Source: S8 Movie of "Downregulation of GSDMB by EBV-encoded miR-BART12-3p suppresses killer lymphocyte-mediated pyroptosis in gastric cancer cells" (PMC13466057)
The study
The authors co-culture human gastric cancer cell lines, with or without EBV, with killer lymphocytes, and test whether the virus and the gasdermin-family protein GSDMB affect whether and how the cancer cells die.

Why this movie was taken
It is the overexpression condition of a pair; the companion movie (S7) shows the same cells with empty vector. The cells are SNU719, a patient-derived, naturally EBV-positive gastric cancer line, transfected with a plasmid expressing GSDMB isoform 3 (yellow-green label and arrow, "SNU719-GSDMB iso3"). They were pre-stained with calcein-AM (green), a dye that marks live cells and is held inside while the plasma membrane is intact. NK-92MI natural killer cells (white label and arrow, "NK") were not stained and appear grey in transmitted light; they were added at 4 per cancer cell. Single panel, green overlaid on transmitted light. Methods give one image every 5 min; the printed clock runs from about 0 to 4 h 55 min. Scale bar 25 µm.

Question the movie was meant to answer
What happens to the GSDMB isoform 3-transfected cancer cells during co-culture with NK cells, with what shape changes, and when?

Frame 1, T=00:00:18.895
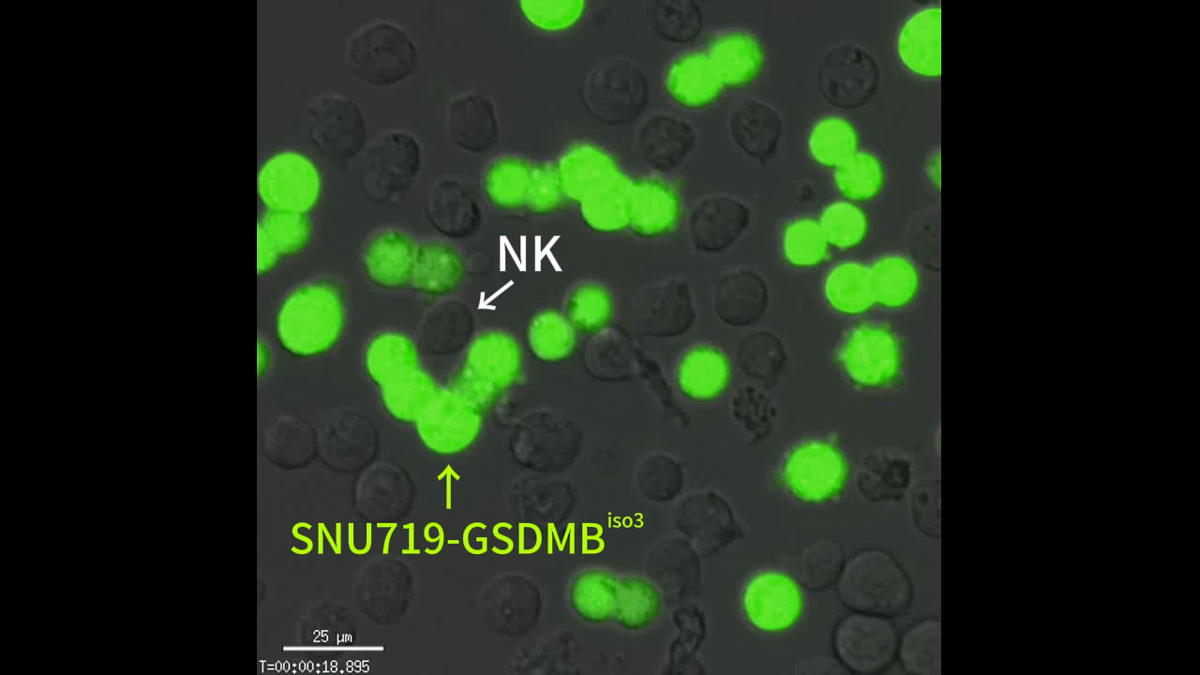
The system is a killing assay in which NK-92MI lymphocytes meet SNU719 gastric cancer cells given extra GSDMB isoform 3. An NK cell normally docks on its target and releases perforin and granzymes at the contact. In other work, granzyme A enters the target and cuts GSDMB, freeing an N-terminal fragment that, in pore-competent isoforms such as isoform 3, perforates the plasma membrane. Water and ions then enter, and the cell balloons and lyses (pyroptosis). The same granules can instead drive caspase-dependent apoptosis, with shrinkage and blebbing, so the experiment asks which death form the loaded cells take. Calcein is small enough to escape through a permeabilised membrane, so its loss would report that step.

At the start, the cancer cells retain strong calcein, so their membranes are largely intact. They are rounded, single or in pairs and short chains, and none is clearly ballooned. A few have fringed edges, perhaps microvilli or small blebs. Calcein does not reveal which cells express the plasmid. Unstained, mostly NK cells lie among them; the labelled one nestles in the cleft of a cancer-cell cluster, but contact alone does not show that it has fired. A few ragged unstained bodies are probably cells already dead before imaging.

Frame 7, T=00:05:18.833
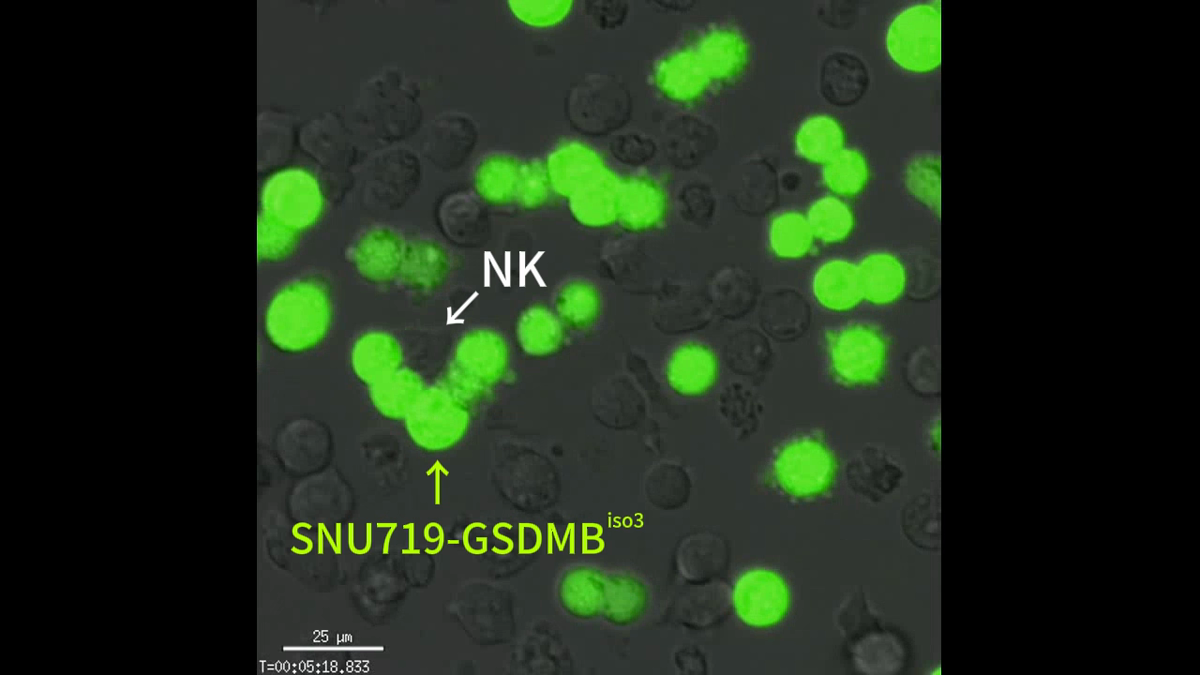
Within five minutes the NK cells are already searching and making contacts, while the cancer cells still hold their membranes closed. The labelled NK cell has lost its round outline and now fills the cleft between the two arms of the cancer-cell cluster. It has probably spread against its targets using actin, as NK cells do when forming a synapse, though granule release cannot be seen. Other unstained cells, probably NK, have changed position or shape relative to the cancer cells.

Several cancer cells now have rougher surfaces: the uppermost pair, nearly smooth before, carries small knobs all round, and the dimmer pair near the labelled NK cell looks ragged. This could be early blebbing as the actin cortex weakens, or protrusions of freshly settled cells; a slight focus change could exaggerate it. Some rough cells have no obvious NK partner, which argues against assuming a granzyme hit. Calcein stays strong in most cells and none balloons, so pyroptotic lysis is not yet evident.

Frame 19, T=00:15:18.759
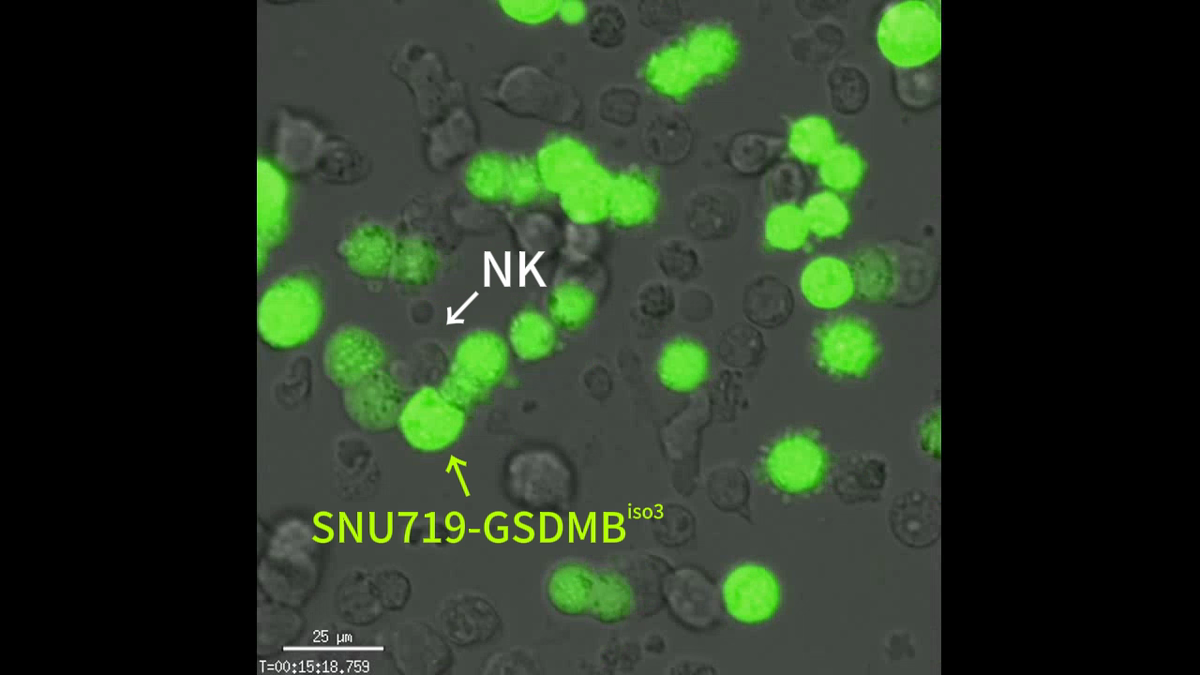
The first cancer cells are now swelling and losing calcein, which fits membrane permeabilisation with water entry rather than apoptotic shrinkage. In the cluster gripped by the labelled NK cell, the upper cell of one arm is already enlarged, mottled and dimmer at about 10 min. Its neighbour, only slightly swollen then, is clearly larger and dimmer by 15 min. Dark spots inside it are probably organelles or vacuoles excluding the remaining dye. Across the field, one cell of a pair touching an unstained cell, probably NK, goes from bright to faint between 10 and 15 min, while its partner stays bright. A cell at the field's upper edge takes another course: it is still bright when a small bud appears on it at 10 min, and by 15 min the bud is a distinct sphere, the first balloon.

The changes are partial and cell by cell, as expected if individual targets are hit. GSDMB pores could explain them, but perforin alone can also leak and swell cells, and swelling itself dilutes calcein. An unstained cell, probably NK, also presses on the lowermost isolated cancer cell at 5, 10 and 15 min, yet that cell stays round and bright, so contact has no visible effect there so far. The knobbly cells remain bright, so surface roughness is not a reliable sign of lysis.

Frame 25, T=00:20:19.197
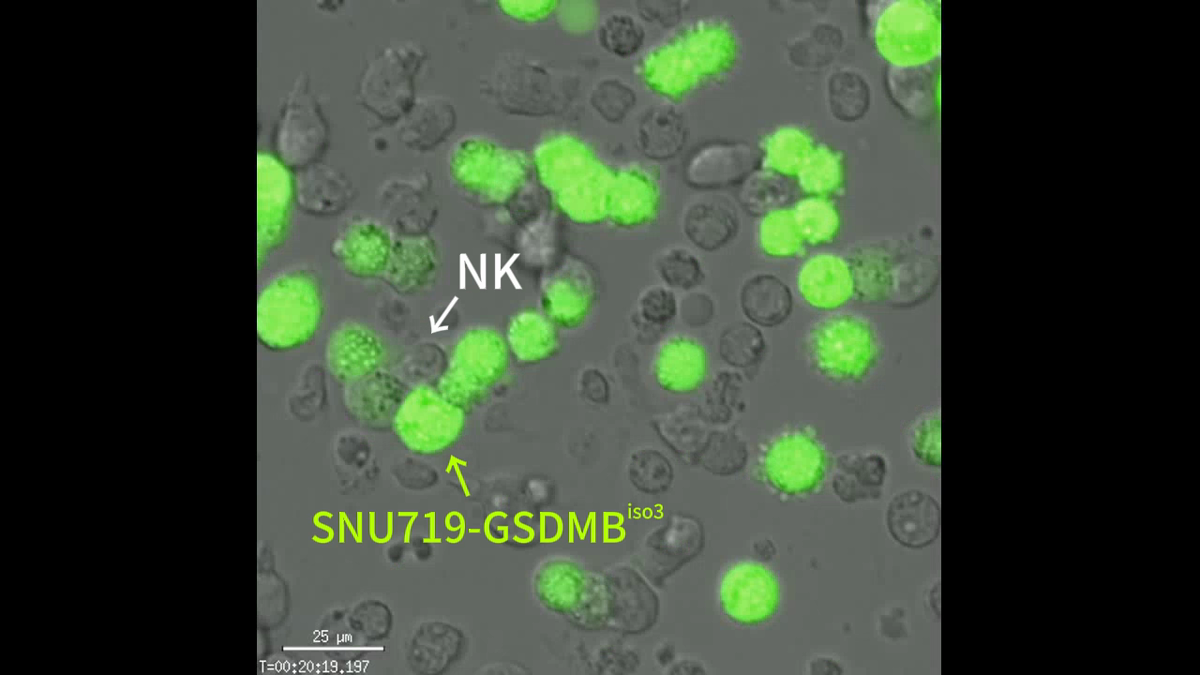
Membrane leakage is spreading through individual cancer cells, and some are now nearly emptied of calcein. In the labelled cluster, the lower cell of the swollen arm fades further without clearly enlarging, so dilution alone no longer explains its loss; dye is probably escaping through perforin or GSDMB pores. Its upper neighbour, which swelled first, keeps more calcein in coarse spots, perhaps because it leaks more slowly or is repairing its membrane. The labelled NK cell stays in the cleft, rounder now.

Two other pairs show the same split. One partner fades to a speckled remnant, most clearly where it abuts an unstained cell, probably NK, while the other stays brighter. At the field's upper edge, the sphere that budded a few minutes ago becomes a wider, pale, smooth disc beside a still-stained cell body, as expected of a balloon filling with water.

The unstained cell that pressed on the lowermost isolated cancer cell has left it; that target is still round and bright, so either no hit was delivered or its effect is delayed. The four-cell group around an unstained, probably NK, cell turns from smooth to knobbly yet keeps its dye, so its cortex is changing before any visible leakage.

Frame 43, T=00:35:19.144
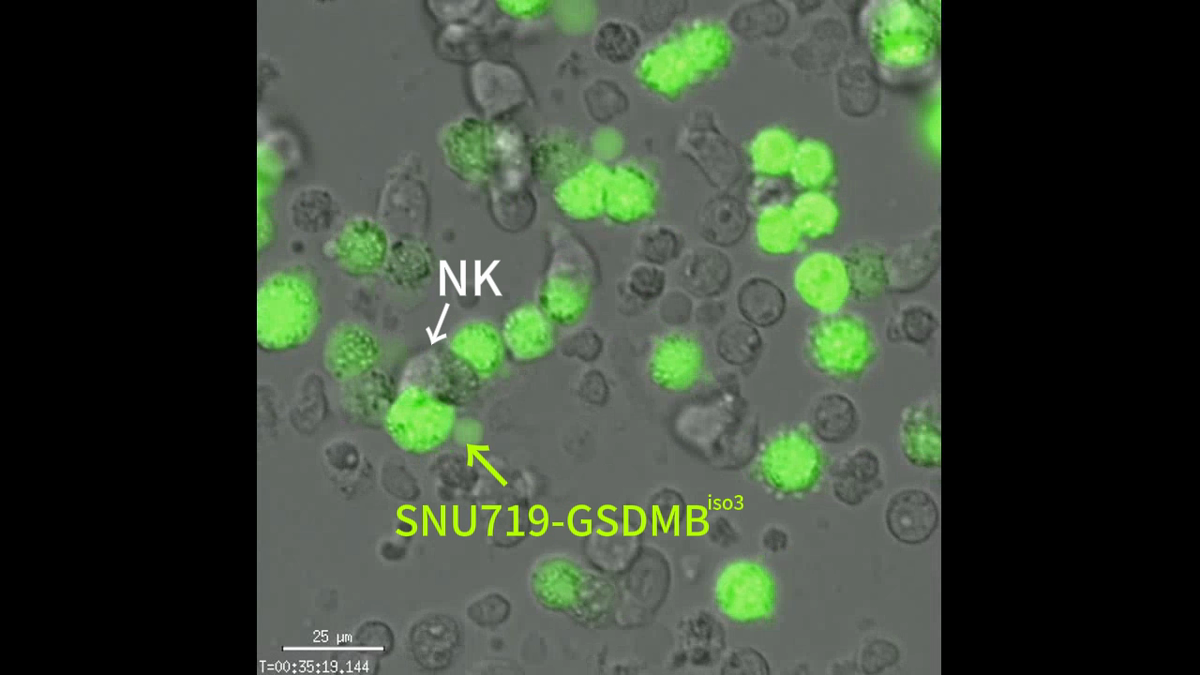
Ballooning is spreading, making a pyroptosis-like lytic death more likely, and it can begin while a cell still looks full of dye. In the chain above the labelled cluster, a cell next to unstained, probably NK, cells is half emptied between 25 and 30 min and is left as a mottled remnant. At 30 min a smooth sphere appears where that remnant meets two bright neighbours, and it enlarges and brightens by 35 while the remnant's dye hardly falls further. The sphere's calcein therefore probably comes from a bright neighbour. Influx through pores could be lifting membrane off a weakened cortex while the membrane is still closed enough to hold dye.

In the labelled cluster, the NK cell presses against the other arm, whose lower cell fades steeply from 20 to 30 min. A balloon appears by 30 min against the bright, arrowed cell and grows by 35, and this body also remains bright. Perforin damage alone could also cause these changes. At the upper-right corner, a cell touched by an unstained cell since 10 min turns granular at 30 min.

In the chain's other pair, one partner empties first and the other follows. The four-cell group has largely smoothed again with its dye retained, so its knobs were reversible rather than an early commitment to death.

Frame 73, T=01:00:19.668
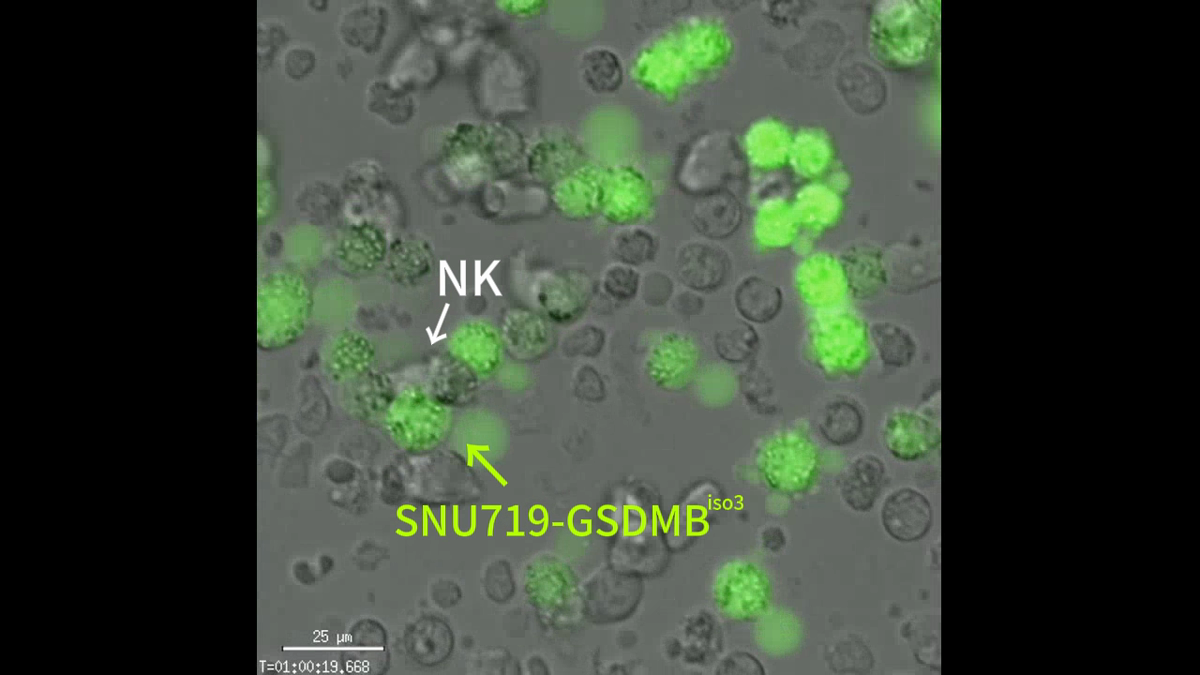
Ballooning is now the main visible response, and it strengthens the case for pyroptosis-like lysis. The arrowed cell stays bright to about 45 min while its balloon enlarges, then slowly loses calcein and turns granular as the balloon keeps growing, which makes it the likely source. At least four other cells show similar balloons. The lowermost isolated cell, left by its unstained visitor about 20 min earlier, has a nub by 40 min that becomes a wide sphere by an hour. Its body dims visibly only after 50 min, although near-maximal signal could hide a small early loss. A hit followed by a delay would fit, but granule release was not seen. Influx through pores probably inflates membrane detached from the cortex, diluting the calcein; the spheres are still closed enough to retain some.

Two cells beside the cluster's right arm instead empty abruptly between 40 and 45 min, with no stained balloon. One had been capped by an unstained, probably NK, cell since about 15 min. They may carry larger or more numerous pores, perhaps from perforin.

Below the four-cell group, the still-bright member of the half-emptied pair extends a broad bulge to the knobbly cell beneath. Unstained cells, probably NK, press on another knobbly cell from about 40 to 55 min; it then dims and sprouts small balloons. The four-cell group stays bright but now buds small spheres.

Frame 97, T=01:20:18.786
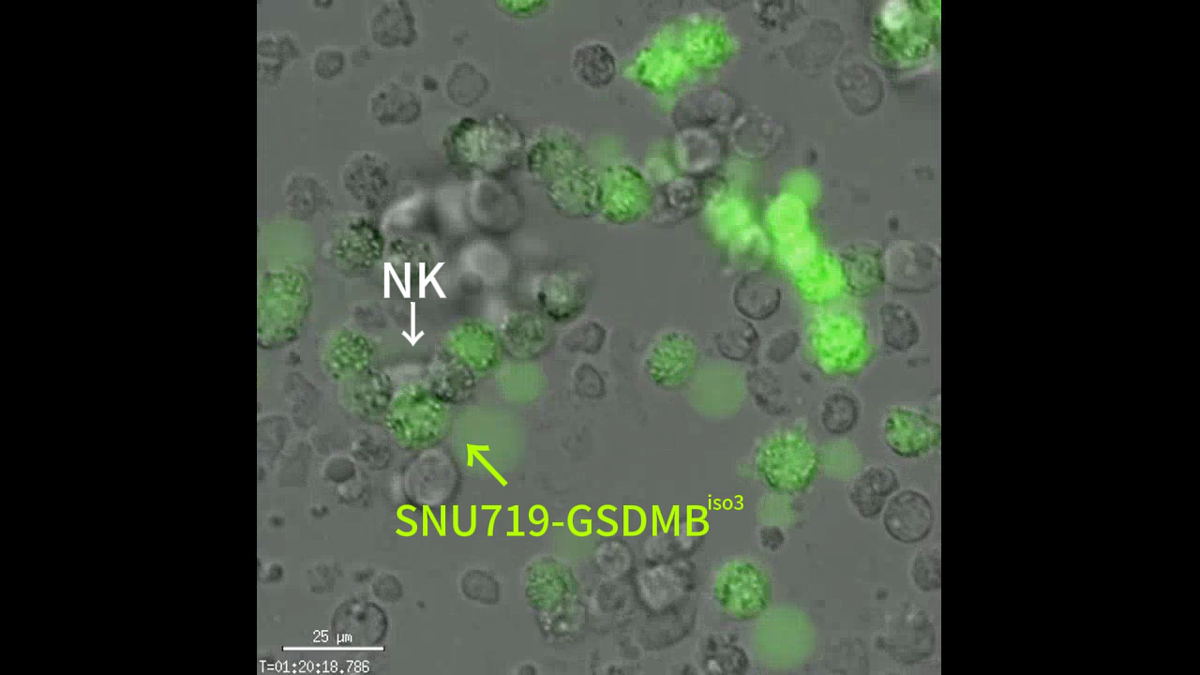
The ballooned cancer cells keep taking in water while the swollen membrane stays largely closed. The spheres on the arrowed cell and two isolated cells widen and pale as their bodies become dimmer and more granular. Growth now takes tens of minutes, unlike the five-minute dimming seen earlier, which suggests slow osmotic inflow into a membrane no longer held by cortex, with calcein diluted and perhaps leaking.

One balloon has already failed. The large sphere on the chain keeps widening until 65 min, begins to fade at 70 and is mostly gone by 75. The middle chain cell loses about half its dye in that same last step, so it was probably the sphere's source, and the two emptied together as expected if they shared one cytoplasm. Rupture or final leakage fits; defocus alone would not empty the body. A smaller pale sphere remains by its neighbour.

Unstained cells, probably NK, gather into a mobile clump that seems to collect loose bodies and press on the four-cell group, whose upper cells tilt out of focus from 70 min. By 80 min the group has been rearranged; most of it still holds strong calcein, but one cell bears a distinct balloon. Mechanical pulling is clear; granule delivery remains a guess.

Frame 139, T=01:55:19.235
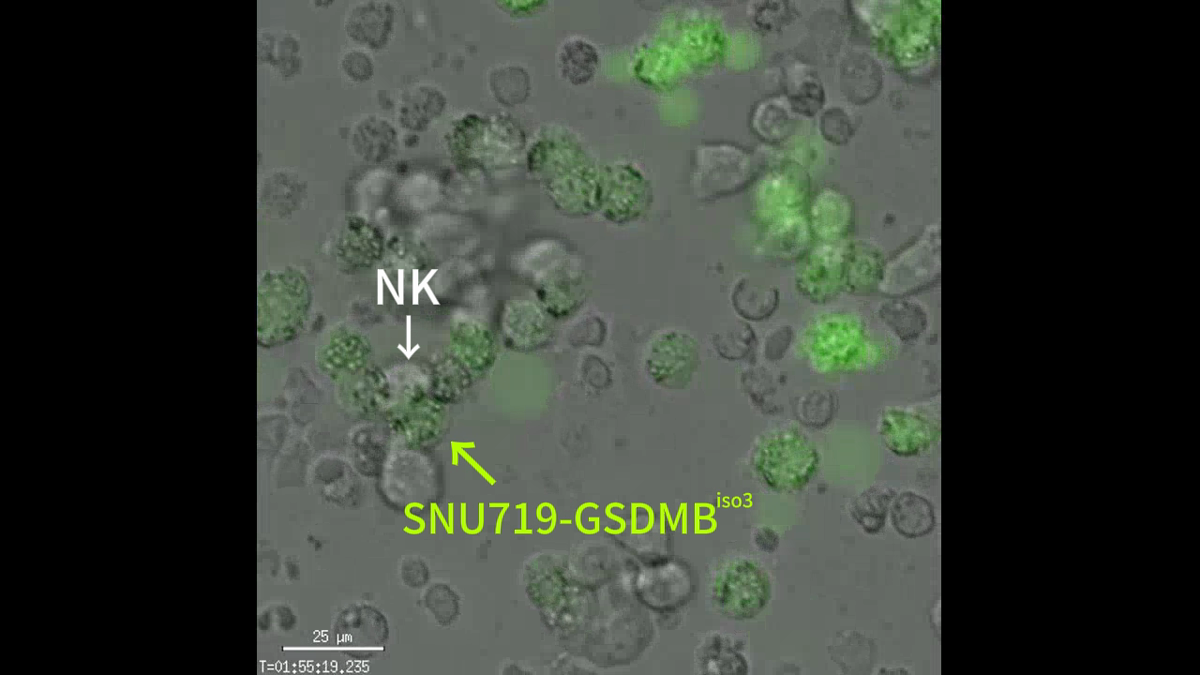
Swollen cancer cells now pass from slow ballooning to abrupt lysis. Between 80 and 85 min the bright member of the pair below the four-cell group loses its bulge and about half its dye in one step, leaving a speckled body. The arrowed cell's balloon persists to 85 min and is gone by 90, and its body dims over the same step. A chain cell loses its dye with its adjoining balloon in that interval. Balloons also vanish from the isolated cell near the centre by 95 min and from the lowermost one by 115. In the four-cell group, one balloon enlarges until 95 min, then disappears by 100 as the cell bearing it and the cell below fade.

Loss within one imaging interval, often with loss from the body, fits membrane rupture or final leakage better than defocus, and suggests balloon and cytoplasm were continuous. In other pyroptotic cells NINJ1 drives rupture, and cells lacking it stay ballooned (PMC12547243); its role here is a guess. The speckled bodies persist rather than fragmenting, which favours lytic death over classical apoptosis.

The cells are not synchronised: two older balloons still widen and pale, while the uppermost pair grows new ones and the brightest cell starts a small bulge.

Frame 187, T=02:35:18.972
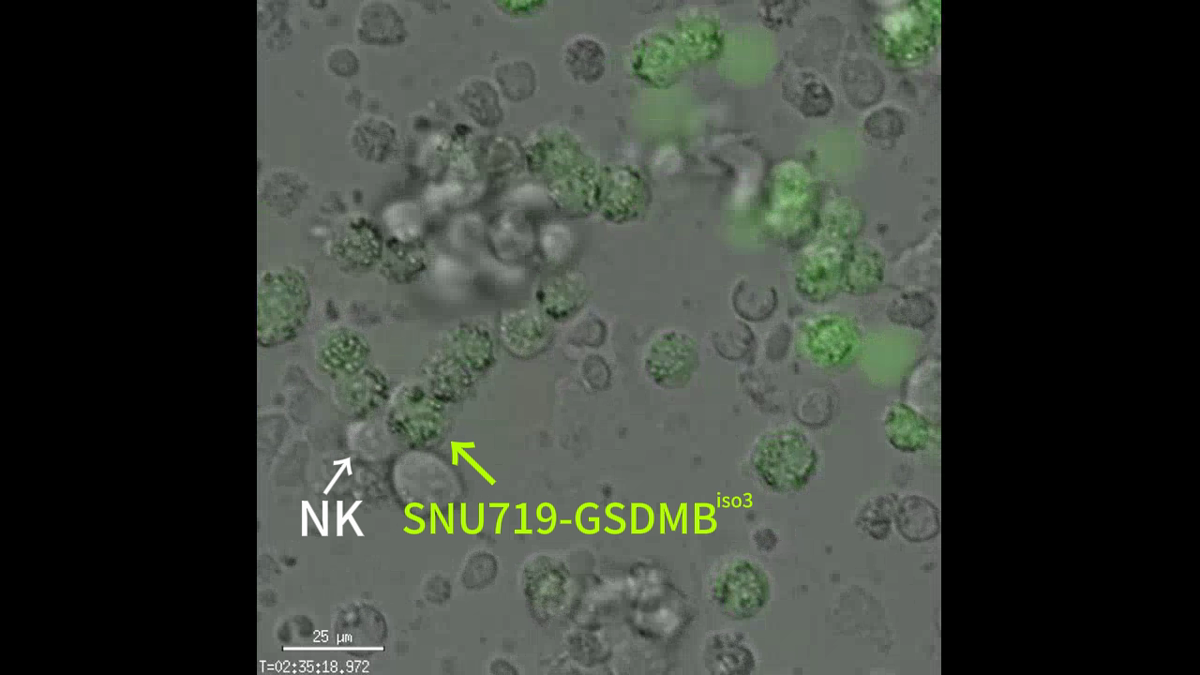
The late responders repeat the sequence of ballooning then lysis, and the labelled NK cell changes position without leaving its emptied targets. It stays in the cleft until 140 min. By 145 the label marks a rounded cell on the outer side of the cluster, touching both the left arm and the arrowed remnant, and it is still there at 155. If it is the same cell, it has squeezed between two targets. In other work, killer cells detach from dying targets before a second kill (PMC5059872); no such departure is visible here.

The large sphere beside the cluster disappears between 120 and 125 min as the end cell of the right arm dims, so that cell was probably its source. The pale sphere on the knobbly isolated cell keeps a steady faint signal to 140 min, then disappears over about ten minutes while its body dims slightly. That is slower than the one-step losses, but still suggests a late failure after prolonged swelling.

The brightest cell's bulge becomes a smooth sphere about 15 µm wide while its body dims and turns granular. The uppermost pair dims too as two of its balloons enlarge. In the four-cell group another sphere grows, yet some bodies keep substantial dye. The unstained clump, probably NK cells, keeps rearranging over speckled remnants, which mostly stay whole.

